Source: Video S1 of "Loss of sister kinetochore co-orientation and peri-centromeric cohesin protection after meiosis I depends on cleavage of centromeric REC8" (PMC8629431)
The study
The authors move spindle-chromosome complexes (SCCs) between mouse oocytes at different meiotic stages. They ask whether the way chromosomes attach and separate is set by the chromosomes and spindle or by the surrounding cytoplasm.

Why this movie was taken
An SCC from a metaphase II oocyte (MII, donor) was fused with a whole metaphase I oocyte (MI, host), giving "MII-SCC+MI". One cell therefore holds donor dyads (two sister chromatids joined near their centromeres) and host bivalents (paired homologous chromosomes, four chromatids). Dashed outlines label each group in the first frame. Left panel, "Fused": the donor SCC joined the host spindle. Right panel, "Separated": it stayed apart from it. Magenta is H2B-mCherry (chromosomes); green is eGFP-CENPC (kinetochores). Live confocal imaging; the methods give 26 z-sections 2 µm apart, every 15 min. No clock or scale bar is visible in the frames supplied.

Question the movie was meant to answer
How do transferred MII chromosomes behave in an MI oocyte, compared with the host's own chromosomes, and does sharing a spindle matter?

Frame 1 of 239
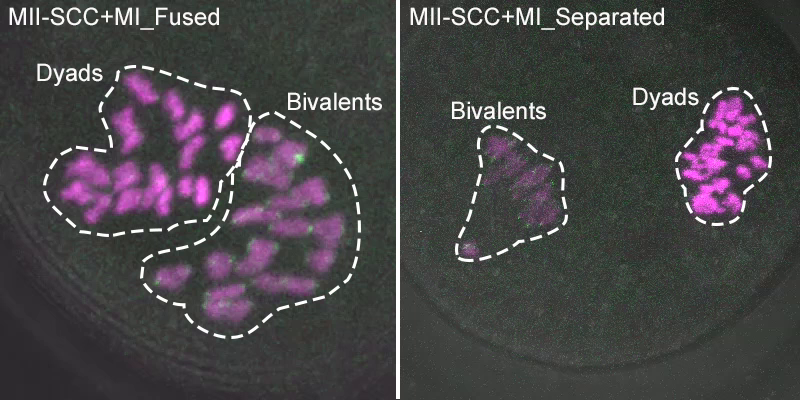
Each of these mouse oocytes holds two chromosome sets, built for different divisions, in one cytoplasm. In normal meiosis I, arm cohesin holds homologues together as bivalents, and each pair of sister kinetochores acts as one unit facing one pole. Separase then cuts arm cohesin, while shugoshin-PP2A protects cohesin near the centromeres, so sisters leave together as dyads. In meiosis II, sister kinetochores face opposite poles and the remaining cohesin is cut, freeing single chromatids. The experiment asks whether donor dyads keep their MII-style attachment and separation in MI cytoplasm, or behave as the host stage dictates, and whether a shared spindle matters.

Both sets are still condensed, and neither oocyte shows anaphase. The host bivalents are bulkier, with faint CENPC spots, several near their ends, as expected for homologous kinetochores pulled toward opposite poles. The dyads are smaller and brighter for H2B-mCherry, probably because they carry more reporter from the donor; their CENPC is barely detectable, so sister orientation cannot be read yet. In the fused cell the two groups abut but remain distinct, without one common plate. In the separated cell they lie well apart, and one host bivalent sits away from its group, suggesting incomplete alignment. Spindles are unlabelled, so their sharing rests on the authors' classification.

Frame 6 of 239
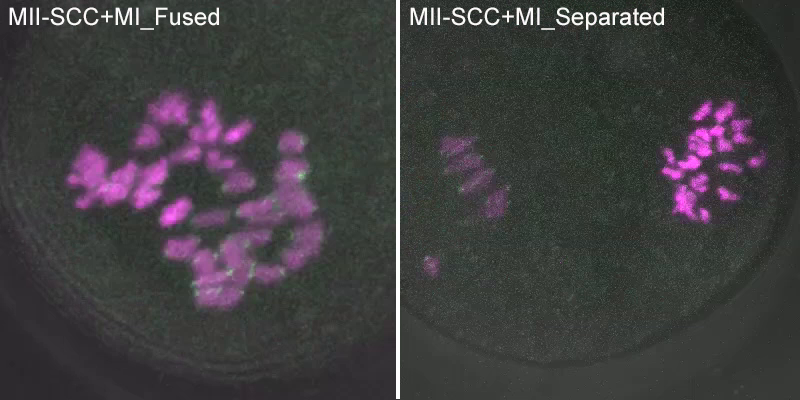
Both chromosome sets are still being repositioned before anaphase. The image changes in one jump, probably a single 15-minute acquisition, so individual paths cannot be traced.

In the fused oocyte, dyads and bivalents have shifted together and now form one loose, irregular ring. Some dyads lie against bivalents, and the gap between the sets has narrowed. This fits microtubules of a shared spindle gathering both sets, although rotation of the spindle could contribute. Many bivalents remain elongated, with CENPC spots near their ends, consistent with homologous kinetochores under opposing pull while arm cohesin holds.

In the separated oocyte, the main host bivalents form a clearer row, lying side by side and elongated across it, as on a metaphase plate. The stray bivalent still has not joined. The donor dyads are more spread out and easier to resolve, but show no two departing groups; this looks like rearrangement, not sister separation. MI cytoplasm has therefore not visibly triggered dyad segregation so far.

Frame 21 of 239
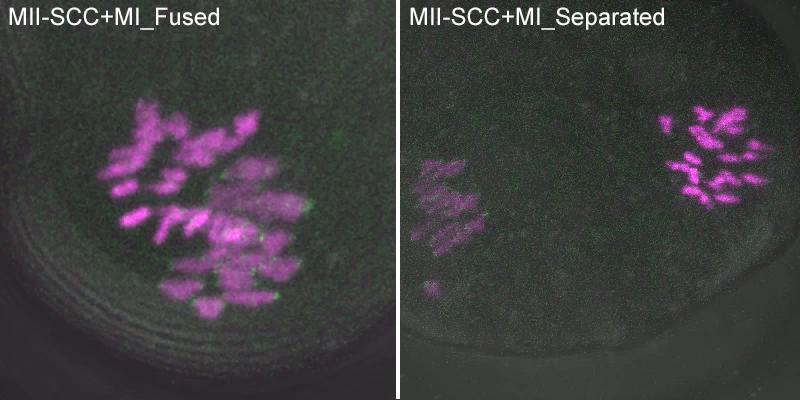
The host bivalents are coming under more consistent bipolar tension, while donor dyads in the fused oocyte are being drawn toward the same spindle organisation. Over about three acquisitions (roughly 45 minutes), the fused cell's bivalents go from a curved cluster to elongated bodies lying nearly parallel, with CENPC at several tips. This is what opposing pull on homologous kinetochores would produce while arm cohesin still holds.

The dyads first stay in an arc with a gap beside the bivalents, then close it; some now overlap the host set, and several lie roughly along its axis. Shared microtubules are probably capturing and orienting them, although overlap in projection could exaggerate mixing.

In the separated oocyte, the bivalents also lie parallel, and the stray remains outside their group. The dyads turn and rearrange among themselves, one sitting at the margin, without forming a tight plate. Neither set separates, so anaphase has not visibly begun, and donor sister-kinetochore orientation remains unreadable.

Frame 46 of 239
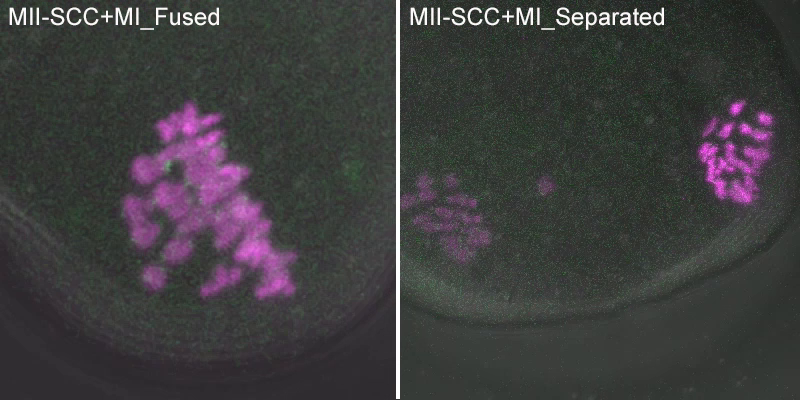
In the fused oocyte, donor dyads have been incorporated into the host's chromosome array. Over at least five acquisitions (about 75 minutes), the dyad arc folds onto the bivalents and the two sets become one oblique, irregular plate, with dyads between bivalents and at its ends. This strengthens the case for a shared spindle.

Alignment is incomplete, however: several rounded bodies, probably host bivalents, come to lie on one side of the plate. One has CENPC facing the plate, so bipolar tension is less uniform than I suggested earlier. They may be poorly attached or simply seen end-on.

In the separated oocyte, the host bivalents look shorter and more spread, probably because their spindle has turned. The stray passes close to them, then lies farther away on the interior side, so it still lacks stable alignment. The dyads draw into a more compact oval near the cortex, apart from the host. Neither oocyte shows two departing sets, so anaphase is still not evident, and sister-kinetochore orientation remains unresolved.

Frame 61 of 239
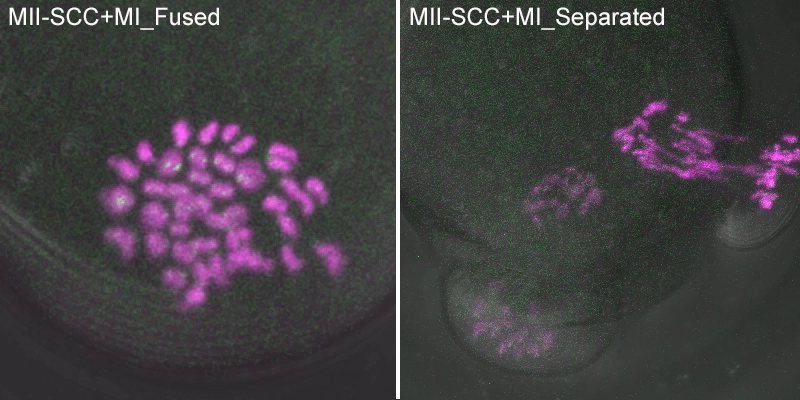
In the separated oocyte, host and donor chromosomes have entered anaphase together, so one cytoplasmic APC/C-separase trigger probably reached both spindles. Over three acquisitions (45 minutes), the stray is lost as a distinct outlier, probably having joined the host group. The host set opens into smaller, more numerous bodies, either bivalents seen end-on or homologues just letting go, and within the last step it is clearly in two, one half staying in the ooplasm and the other enclosed in a large polar body.

The dyads first send a few members inward, away from the cortex, then turn to lie parallel and stretch along an axis toward it, and finally split between the oocyte and a second protrusion. Thin H2B-mCherry threads still link the halves. This suggests sister chromatids being pulled apart with incomplete separation, but without resolved CENPC, whole dyads distributed to either side cannot be excluded.

In the fused oocyte, the plate has opened into a broad rosette, with bivalents mostly inside and many dyads around the rim, probably because the spindle has turned to show it face-on. No sets depart, so it remains before anaphase; poorly attached chromosomes may be sustaining the checkpoint.

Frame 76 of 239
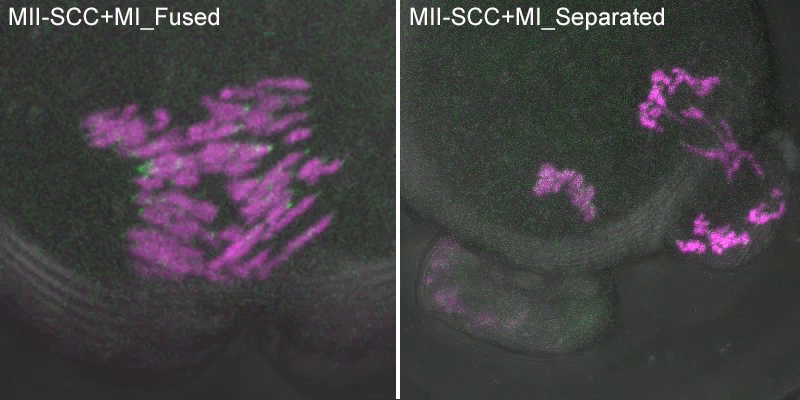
In the fused oocyte, the shared spindle has now probably started anaphase, about 45 minutes after the separated oocyte was seen dividing. The rosette first turns side-on and tightens into a plate, with bivalents stretched across it, supporting the face-on reading. In the last step the plate splits along its middle into two offset sets, with CENPC leading at the outer edge of one, as expected when kinetochores pull chromosomes poleward after separase cuts cohesin. Donor and host chromosomes seem to move together, but the overlapping streaks cannot be assigned to either, so whether sisters part here remains open. The nearby cortex indents, perhaps the start of polar body extrusion.

In the separated oocyte, the host set remaining inside packs into a compact band. The donor halves move further apart, but stretched chromatin still lags between them. Being drawn out both ways fits sister chromatids attached to opposite poles and disjoining imperfectly better than intact dyads sorted to either side, though CENPC does not confirm it.

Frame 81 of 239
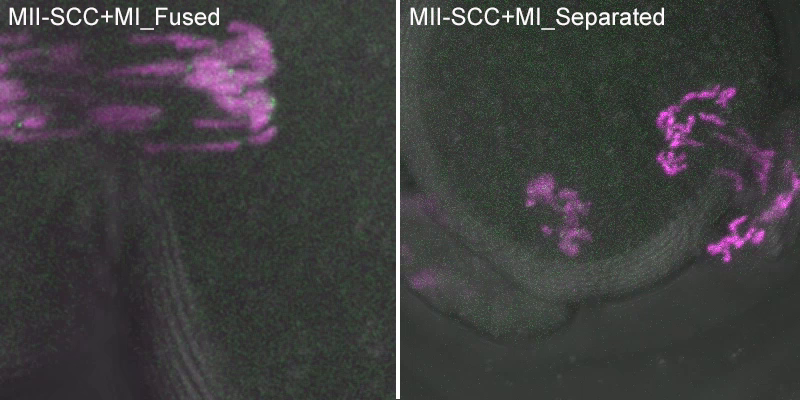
The fused oocyte is now clearly in anaphase, confirming the earlier tentative call, and has begun dividing its cytoplasm. In what looks like one acquisition (about 15 minutes), the two sets move well apart along the shared spindle. The set fully in view gathers into a dense, curved front with a few CENPC spots at its leading edge, as kinetochores pulled poleward would produce. Several chromosomes trail as long streaks, and others remain in the midzone. These may be dyads or bivalents still joined by cohesin, or chromosomes pulled toward both poles; their identity is unreadable.

The cortical indentation has deepened into a cleft aimed at the midzone, so it is better read as a cleavage furrow, probably induced by a spindle lying along the cortex. That could give an unusually large polar body.

In the separated oocyte, the retained host chromosomes loosen from their compact band, perhaps partly through a change of view. Donor chromatin still lags between its two halves, so disjunction remains incomplete.

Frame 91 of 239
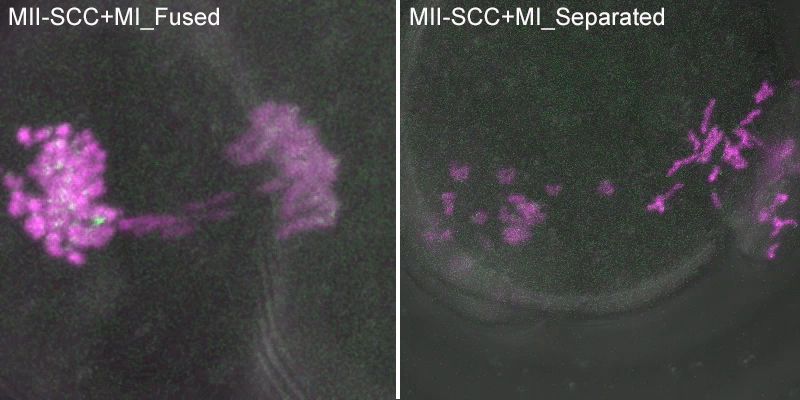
The separated oocyte appears to be leaving anaphase without forming nuclei, as expected at the MI-to-MII transition, when CDK1 activity normally rises again. Over two acquisitions (about 30 minutes), its retained host chromosomes scatter into short, distinct, condensed bodies, some V-shaped, as dyads joined near their centromeres would look. Their spindle is probably being rebuilt. The retained donor chromosomes instead resolve into thin, often single rods, and most of the lagging chromatin between the donor halves clears. This strengthens the case that donor sisters separated in MI cytoplasm, although crossing rods could hide intact dyads.

In the fused oocyte, most of the midzone streaks are drawn into the two sets, so most chromosomes have disjoined; the gap between the sets does not obviously widen, so their poleward movement was probably largely over. One set appears as a rosette of rounded bodies with CENPC spots among them, the other as a blurred mass, probably out of focus. Stretched chromatin still reaches across the midzone toward the cleavage boundary, so at least one chromosome remains entangled, incompletely released from cohesin, or attached to both poles.

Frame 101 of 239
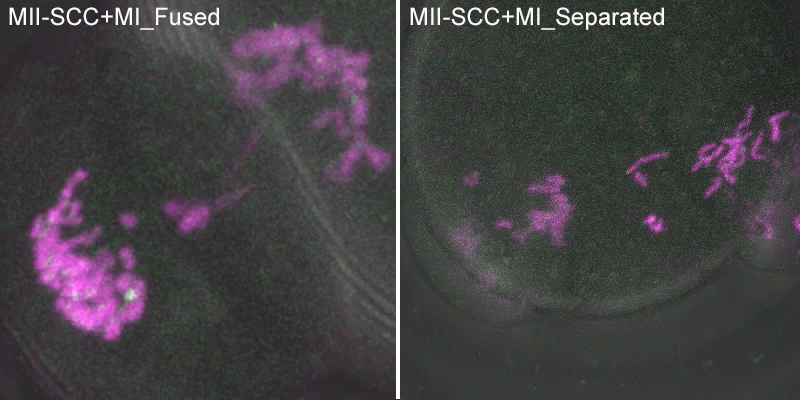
The fused oocyte is finishing cytokinesis while clearing its chromatin bridge. Over about two acquisitions (30 minutes), the streak between the sets thins, and most of its chromatin draws back into a compact body on the near side of the cleavage boundary, trailing a fine thread toward the other set. Residual cohesin or entanglement is probably giving way, but at least one chromosome remains excluded from both sets. The boundary now passes between the sets. One set has turned into a crescent and the other resolves into a curved chain of condensed chromosomes, with neither forming a nucleus.

In the separated oocyte, host chromosomes begin gathering from their scatter into a tighter group, as expected if a new spindle is capturing dyads. The retained donor rods briefly line up lengthwise, then loosen, leaving a few well apart. Single chromatids, lacking a sister to oppose the pull, would struggle to hold a plate, so this fits sister separation. However, a V-shaped pair among the outliers could be an intact dyad.

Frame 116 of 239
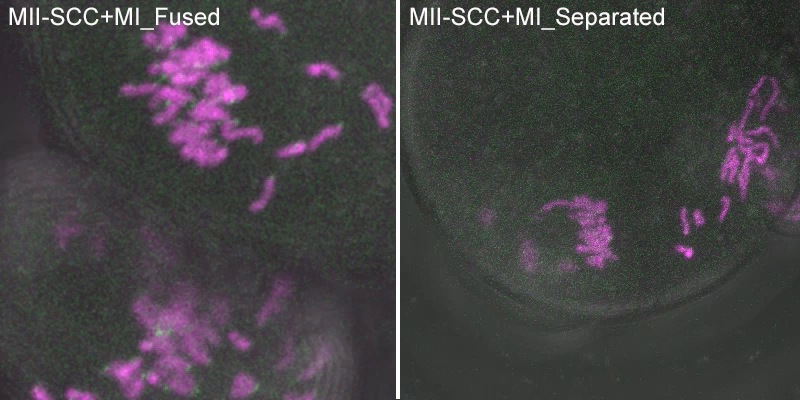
The retained host chromosomes in the separated oocyte now behave like normal MII dyads. Over three acquisitions (45 minutes) they go from a loose cluster to a narrow side-by-side row, so a new spindle is probably balancing sister kinetochores. The donor rods form no plate, and a few stay stranded between the sets. The V-shaped pair comes apart: its longer rod is last seen alone near the host row, then is gone from there as a rod of similar thinness extends from the host row on that side, and later an arm trails from the row's other side. The host spindle has probably captured a single donor chromatid and cannot hold it at the middle, although a stretched host dyad is possible. One cytoplasm supports alignment of one set but not the other, which points to single donor chromatids lacking a sister.

In the fused oocyte, the last bridge thread disappears and the excluded body is left as a separate chromosome. One set then assembles a plate, with several rods scattered to one side. The other set loosens and partly leaves view, but first shows outlying rods with CENPC at one end, as single telocentric mouse chromatids would look. Donor sisters therefore probably separated here too, although the rods' origin cannot be traced and some may be dyads.

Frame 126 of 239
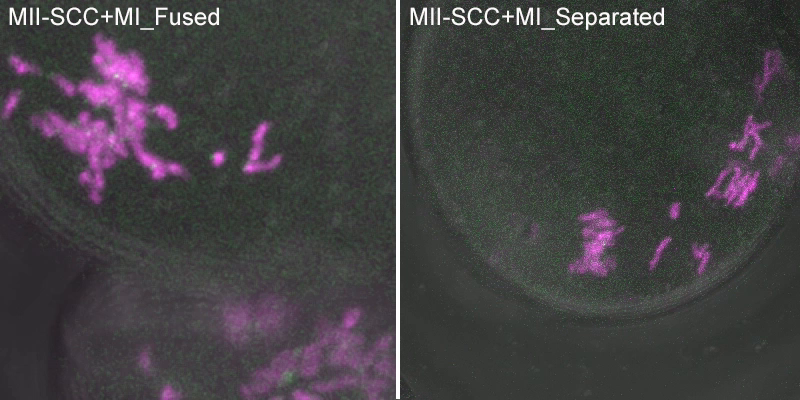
The host dyads in the separated oocyte hold an MII-like plate, while the donor chromosomes keep changing arrangement. Over two acquisitions (about 30 minutes), the host row stays narrow, as expected when sister kinetochores pull against each other; the arm trailing from it hooks back and is then no longer distinct, so a captured chromatid may have been drawn into the row. The donor rods bunch up, then several lie side by side in a short row, with others apart and a few still wandering between the sets. Single chromatids can be gathered by microtubules, or bind both poles through one kinetochore, but without a sister they cannot hold balanced tension.

In the fused oocyte, the plate I described earlier proves unstable: it loosens, extends chromosomes outward, and becomes a branched cluster nearer the cortex. Spindle rotation may contribute, but rods now lie on both sides of it, which fits a mix of dyads and single chromatids on one spindle. The set across the cleavage boundary scatters and partly leaves view. No new anaphase is evident.

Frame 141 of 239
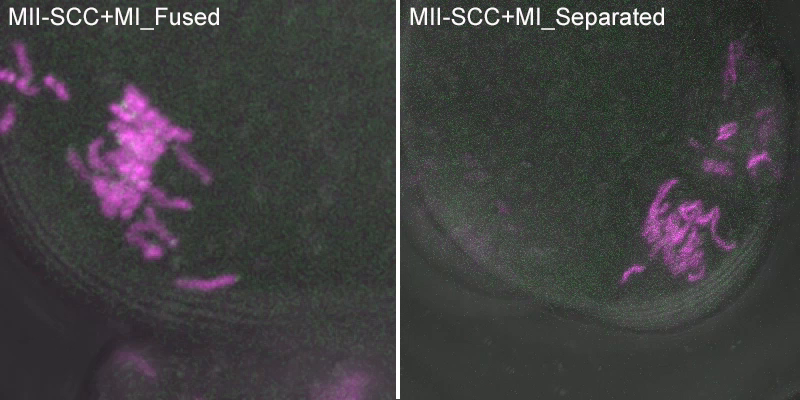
The separated oocyte's two retained sets are losing their independence, and the host plate loses its order as they meet. Over three acquisitions (about 45 minutes), the host row shifts toward the donor rods, and the chromosomes wandering between them come to lie against it. It then opens into a loose tangle of curved and straight rods, leaving a few donor rods apart and one chromosome on the far side. Microtubules of the host spindle are probably capturing donor chromatids, perhaps by merging with the donor spindle, although a turning spindle could also make the plate look disordered. The host plate I called stable was therefore only transiently so.

In the fused oocyte, the branched cluster condenses into an oblique plate again, and the outlying rods on the interior side draw closer. Rods still lie on both sides, and one sits near the cortex, as expected if dyads align while unpaired chromatids drift poleward. Neither oocyte shows a new anaphase.

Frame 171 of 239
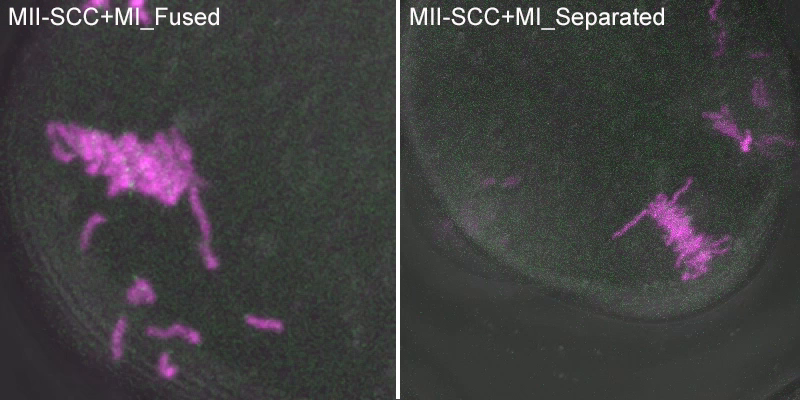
Both oocytes now behave as if arrested at metaphase II: paired chromosomes hold a plate while unpaired ones wander. Over about six acquisitions (90 minutes), the separated oocyte's host tangle draws back into a narrow row, and the chromosome on its far side is no longer distinct. A few long arms then jut from the row, perhaps captured donor chromatids or dyads pulled unevenly. Other donor rods remain as a small cluster and a loose string near the cortex, so the sets only partly mixed, and I overstated their loss of independence.

In the fused oocyte, the main plate persists while its axis swings repeatedly, opening once before tightening, probably as the spindle turns. Rods leave and rejoin its edges, and several lie scattered toward the cortex. Several rods close to the plate carry CENPC at the tip facing away from it, as expected if a lone kinetochore is pulled poleward without a sister opposing it. Some rods farther out, near the cortex, instead carry it at the end facing back toward the plate, as if drawn from beyond toward the same pole. Both orientations strengthen the case for single chromatids, probably donor-derived. Neither plate splits.

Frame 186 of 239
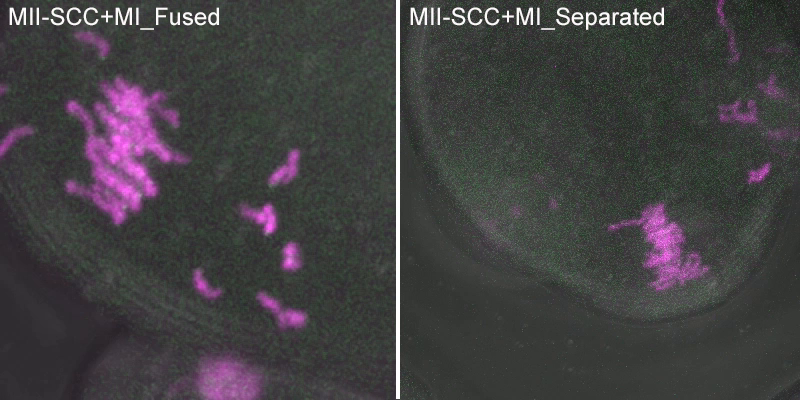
Both oocytes remain arrested in a metaphase II-like state, and the fused oocyte now shows most clearly how its spindle may sort paired from unpaired chromosomes. Over three acquisitions (45 minutes) its plate turns, and loose rods lie off both faces, several toward the interior and a few near the cortex. Midway, rods near the plate carry CENPC at the far tip, whereas several farther out, toward the cleavage boundary, carry it at the near one. Dyads balanced by opposing sister kinetochores would hold the middle while lone kinetochores converge on a pole, so these rods are less random than my word "wander" implied. Midway, several CENPC spots also lie within the plate while arms project from both faces, as expected of telocentric dyads. The plate then loosens, but no two sets depart. Blurred H2B-mCherry from the set across the cleavage boundary, probably polar body chromatin, comes back into view.

In the separated oocyte, the host plate holds. One arm jutting from it breaks away as a short piece, then is no longer distinct, so it was probably a loosely held chromatid. The donor rods stay scattered, still without a plate.

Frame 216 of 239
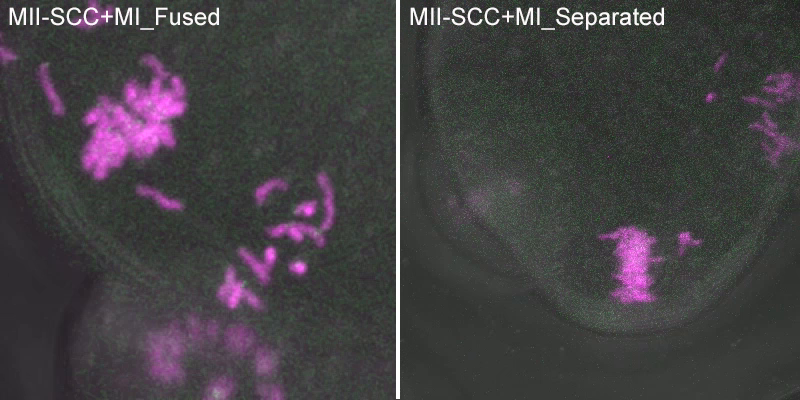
Both oocytes stay in their metaphase II-like arrest, and the sorting of paired from unpaired chromosomes persists. Over six acquisitions (90 minutes), the fused oocyte's plate keeps swinging and tightening without splitting. Off its interior face, the rods rearrange from a scatter into strings and then a loose arc near the cleavage boundary. Near the plate, single rods repeatedly show CENPC at the tip facing away from it, as expected of telocentric chromatids pulled poleward by one kinetochore. Some rods farther off show it at the opposite end, including a curved rod whose bright CENPC points back toward the plate side. A pole lying between the plate and the outer rods would explain both orientations, although microtubules are unlabelled and many rods show no clear CENPC. Beyond the boundary, the blurred mass resolves into several separate chromatin clumps, so the polar body set has dispersed or come into focus.

In the separated oocyte, the host plate narrows while a short, sometimes double-looking body moves toward it in the last two steps, ending just beside it. The host spindle is probably capturing it; it could be an intact dyad or neighbouring chromatids. Other donor rods leave and re-enter view, still without forming a plate.

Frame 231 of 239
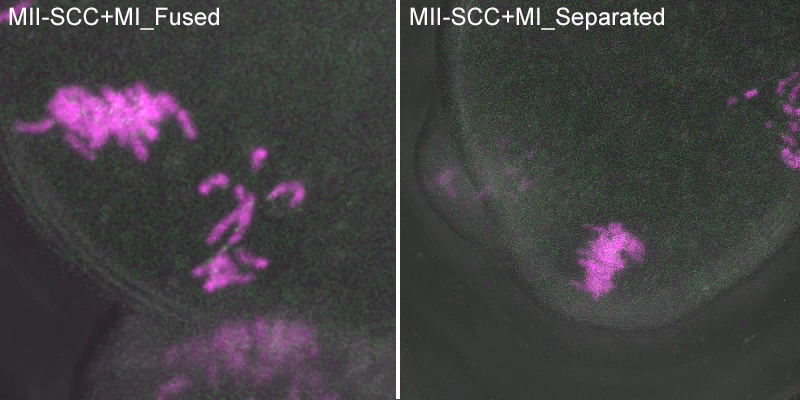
Both oocytes hold their metaphase II-like arrest over three acquisitions (45 minutes), with chromosomes condensed and no plate splitting. In the separated oocyte, the short body beside the host plate disappears as a distinct body in the first step, and a bulge then appears at that corner. This supports capture by the host spindle, though drift out of focus is possible. The plate later tilts and broadens, probably because its spindle turns. The donor rods spread, then partly leave view, still without a plate.

In the fused oocyte, the plate swings by roughly 45 degrees. A curved rod lies off its cleavage-facing side, then is no longer distinct, while others project from its ends, so loose chromatids probably keep exchanging with the spindle. The rods near the cleavage boundary regroup from a string into near-parallel pairs and a cluster, but barely follow the turn. Their CENPC tips now point in mixed directions, a few still toward the gap beside the plate. That weakens my pole-region reading: they may be held by separate microtubules or only loosely tethered. Their side-by-side lie does not make them sister pairs.

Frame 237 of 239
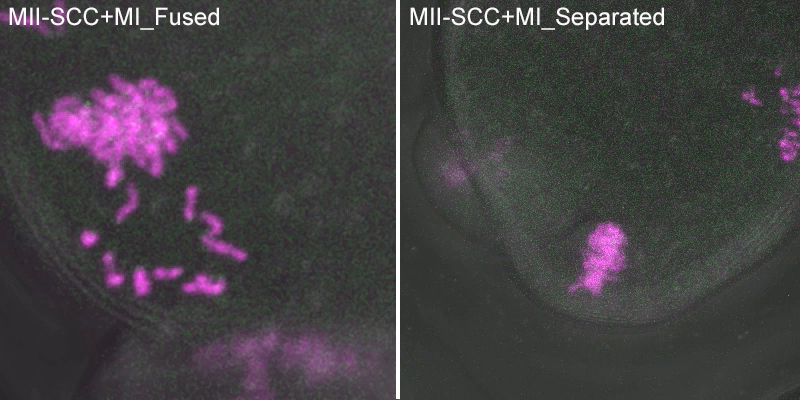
Both oocytes stay arrested, and the fused oocyte's loose chromatids redistribute in one acquisition (about 15 minutes). Its plate thickens and tilts, probably as the spindle turns, without two sets departing. The cluster and near-parallel rods open into a ring of mostly separate short rods around a clear space between plate and cleavage boundary. Two rods near the plate carry CENPC at the tip facing away from it, while some rods on the far side of the ring carry it on their plate-facing end. Both point into the clear space, as expected if lone kinetochores are drawn toward a pole there. This partly revives the pole-region reading, but microtubules are unlabelled.

In the separated oocyte, the host plate narrows again with one arm projecting, while donor rods still form no plate.

Overall, donor sisters probably separated during the host's anaphase I, with or without a shared spindle, while host chromosomes became alignable dyads. This suggests that attachment and cohesin protection travel with the chromosomes, rather than being set by cytoplasm alone.

